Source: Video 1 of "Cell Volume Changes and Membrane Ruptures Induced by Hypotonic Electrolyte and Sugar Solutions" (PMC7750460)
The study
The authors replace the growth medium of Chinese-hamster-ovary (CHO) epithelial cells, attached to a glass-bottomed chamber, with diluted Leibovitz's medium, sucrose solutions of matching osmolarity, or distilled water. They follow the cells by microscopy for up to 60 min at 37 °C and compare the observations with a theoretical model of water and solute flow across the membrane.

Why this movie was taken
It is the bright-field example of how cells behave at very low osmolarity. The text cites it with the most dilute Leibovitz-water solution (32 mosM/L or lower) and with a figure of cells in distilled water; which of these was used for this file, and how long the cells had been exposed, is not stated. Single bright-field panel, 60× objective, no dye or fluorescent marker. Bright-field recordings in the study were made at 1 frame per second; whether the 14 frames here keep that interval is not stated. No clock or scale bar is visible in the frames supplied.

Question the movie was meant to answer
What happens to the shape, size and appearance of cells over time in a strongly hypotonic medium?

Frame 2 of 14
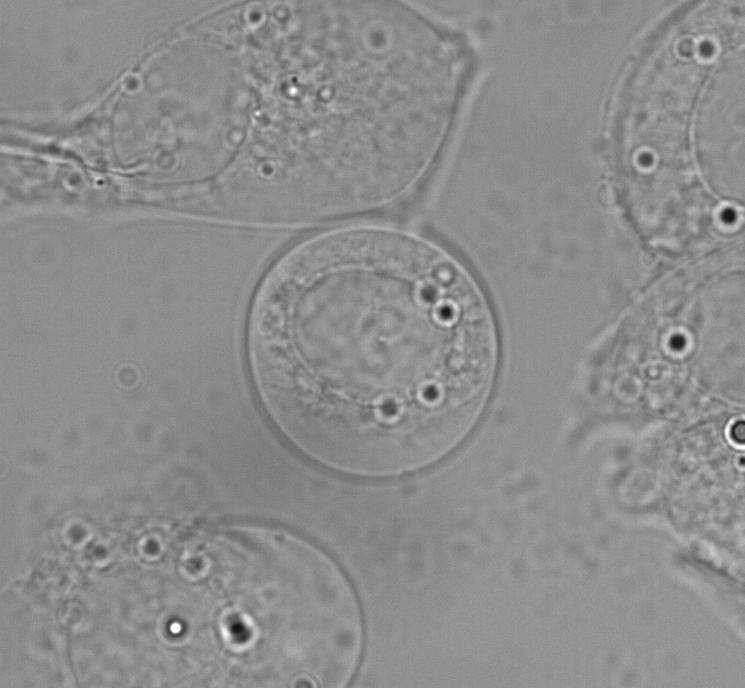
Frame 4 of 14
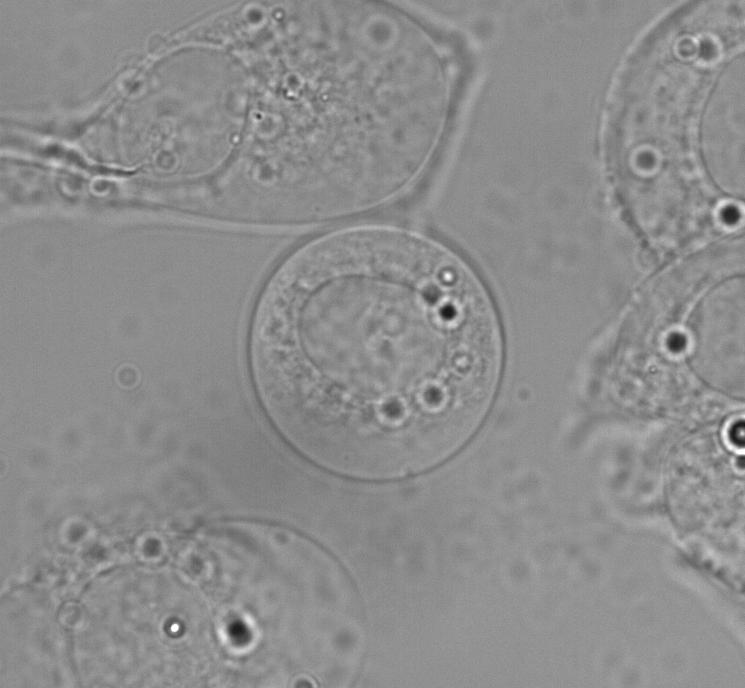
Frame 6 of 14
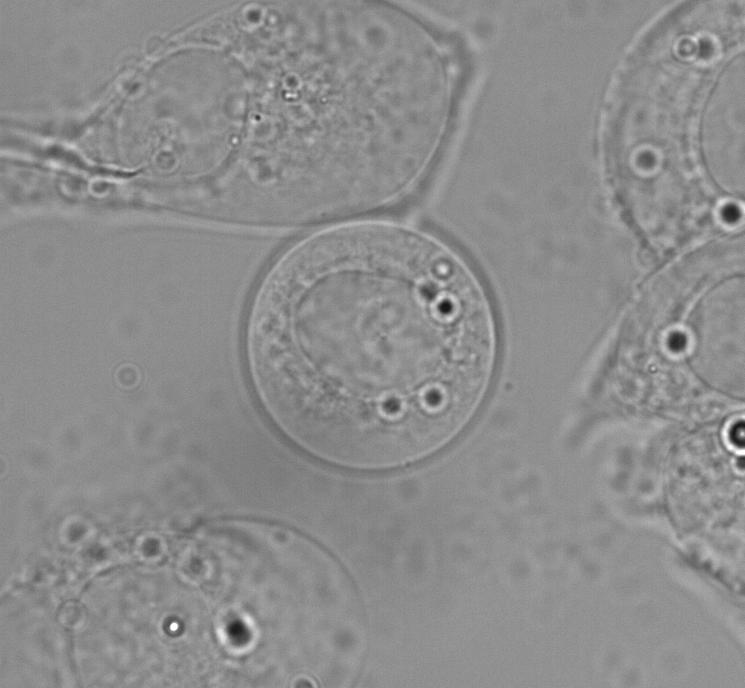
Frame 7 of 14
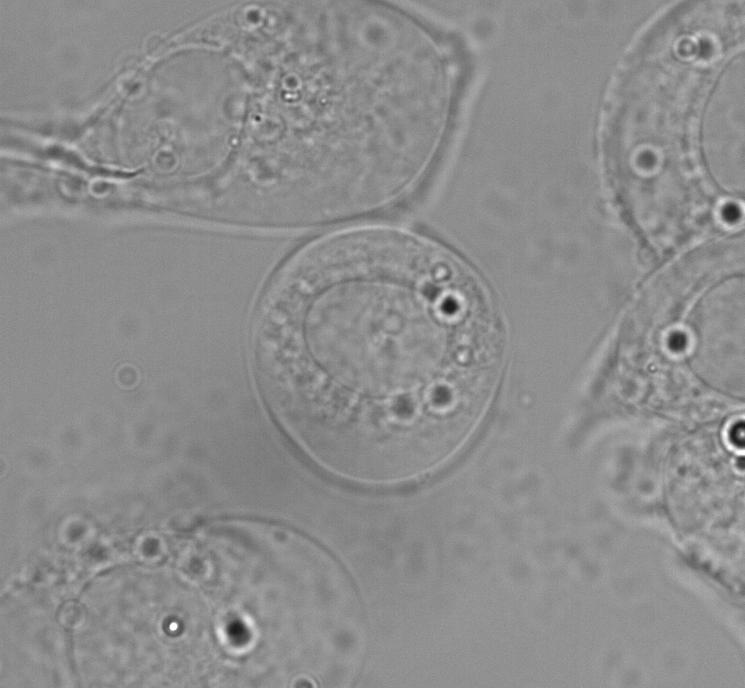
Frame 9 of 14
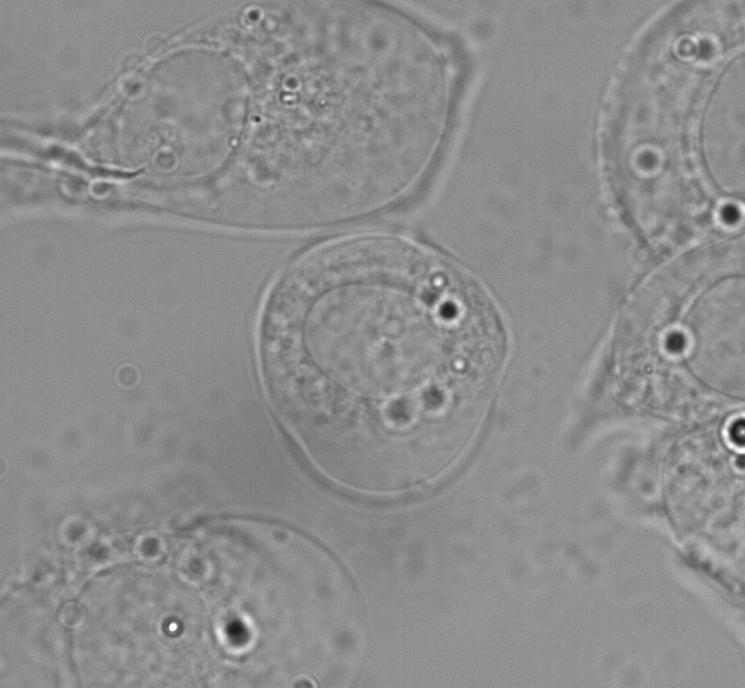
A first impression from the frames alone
Roundness is lost within one frame, with faint double contours but no collapse. Seen: between frames 6 and 7 the outline goes from nearly circular to egg-shaped and its flanks become faint and doubled, while neighbours stay sharp and almost still. The cell does not shrink into a ghost afterwards. Known: strongly swollen membranes can open transient pores and reseal, and membrane can also detach from cortex to form blebs. Inference: either a brief pore or abrupt cortex or adhesion failure fits. Shape loss without collapse would also be expected if a pore closes after a small release.

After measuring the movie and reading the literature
Water-swollen cell suddenly goes slack: a documented rupture
One cell blown up into an almost perfect ball by very dilute medium lost its roundness within one to two frames without collapsing, probably because its membrane tore, and the authors present this movie as just such a 'slow rupture'.

A cell swollen into a ball by very dilute medium can be treated as a pressurised bag. Is the sudden loss of roundness between frames 6 and 7 real, and did the bag tear or only slip off its inner skeleton?

The pore cannot be tested directly in this unlabelled movie. I found no gap, jet or displaced debris, and the debris test would have seen bulk shifts of about 2 px or more. What follows rests on one event in one of about six cells.

The shape change is real. Over frames 2-6 the cell rounds up: the spread of its outline radius falls from 2.2 to 0.5 px. The bottom edge then jumps 17.7 px outward, and 9.2 px more in the next interval, after which it is nearly still. Both flanks turn faint and doubled in frame 7. Neighbours hold their contrast and position, which excludes stage drift or global focus change. There is no collapse; projected area changes by -0.5 to +6.7% depending on the line traced. The lasting contrast loss is confined to the right, bottom and top, while the left recovers fully, so it is not evidence of uniform loss of contents.

The organelle-poor cap at the bottom predates the event and afterwards stands out as a bulge. Membrane had probably left the cytoskeleton earlier (inference).

The dye movie supplies the link. One of three dye-filled cells changes shape, in the same frame as an external dye plume. The edge away from the plume moves 24.8 to 39.0 px, so glare alone does not explain it; two neighbours are unchanged. Its signal then falls from 233 to 78 while an outline remains. Thus keeping an outline does not show a small release or a closed pore, contrary to part of the first reader's inference. That cell also extends and then shrinks, which the Video 1 cell does not, so the match is partial. Cortical recoil or adhesion loss without a pore remains possible.

The paper reports the event. It captions this movie 'Non-selective leakage of the cell content', cites it for slow ruptures with complete or partial resealing, and Figure 3 shows one similar bright-field cell and one stained cell with a gap. All ten figures and the supplement were opened. The nearest other paper opened, from the same group, describes slow ruptures in nystatin-treated CHO cells. The observation stands, rupture is likely but untested in this cell, and only the outline and contrast numbers are added.

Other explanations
1) Abrupt cortex or adhesion failure without a pore, about 15%. For: no gap or flow seen, area stable, one-sided edge change, bleb-like cap. Against: the cap precedes the event; a still-pressurised bleb should not leave flattened, cornered flanks; the one dye-filled cell with a similar jump leaked. Rupture and cortical recoil may be one event.
2) Brief pore with small release and resealing (sub-case of the main explanation; cannot tell). For: outline stable from about frame 9. Against: no re-rounding by frame 14.
3) Focus or stage artefact, <3% for the shape change: neighbour edges and positions hold. Local height change of this cell probably contributes to the faint edges.
4) Motion blur within frame 7: may add to the one-frame faintness, not to the lasting shape.

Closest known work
PMC7750460 (source, opened): the same movie, presented as leakage during slow rupture.
PMC5082891 (nearest other paper, passages opened): same group, CHO cells with nystatin; slow ruptures with leakage, volume loss in a few seconds, resealing to a smaller radius (its S1 Video, not viewed), versus fast ruptures with collapse. Differs: nystatin instead of dilution.
PMC4197780 (abstract only): swell-burst cycles in lipid vesicles; no cortex.
PMC12699424 (abstract only): bleb expansion by membrane-cortex separation; bears on the rival.
Left as new: only the frame-by-frame outline and contrast numbers for one cell.

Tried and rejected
Projected area as a volume proxy: contours disagree (+6.7% vs -0.5%). Whole-outline contrast loss as evidence of content loss: one-sided, so withdrawn. Debris shift as evidence of a jet: none; the positive control recovers >=2-px shifts, underestimated in some boxes, but poorly 1 px. A band-passed version of that test failed with a software error and gave no result. Free contour tracing after the event jumped to the nucleus. Clear-cap intensity and nuclear texture: no step, which does not support dilution. Video 2 saturated-area and eccentricity values in frame 6 are inflated by plume glare; replaced by far-side edge radii.

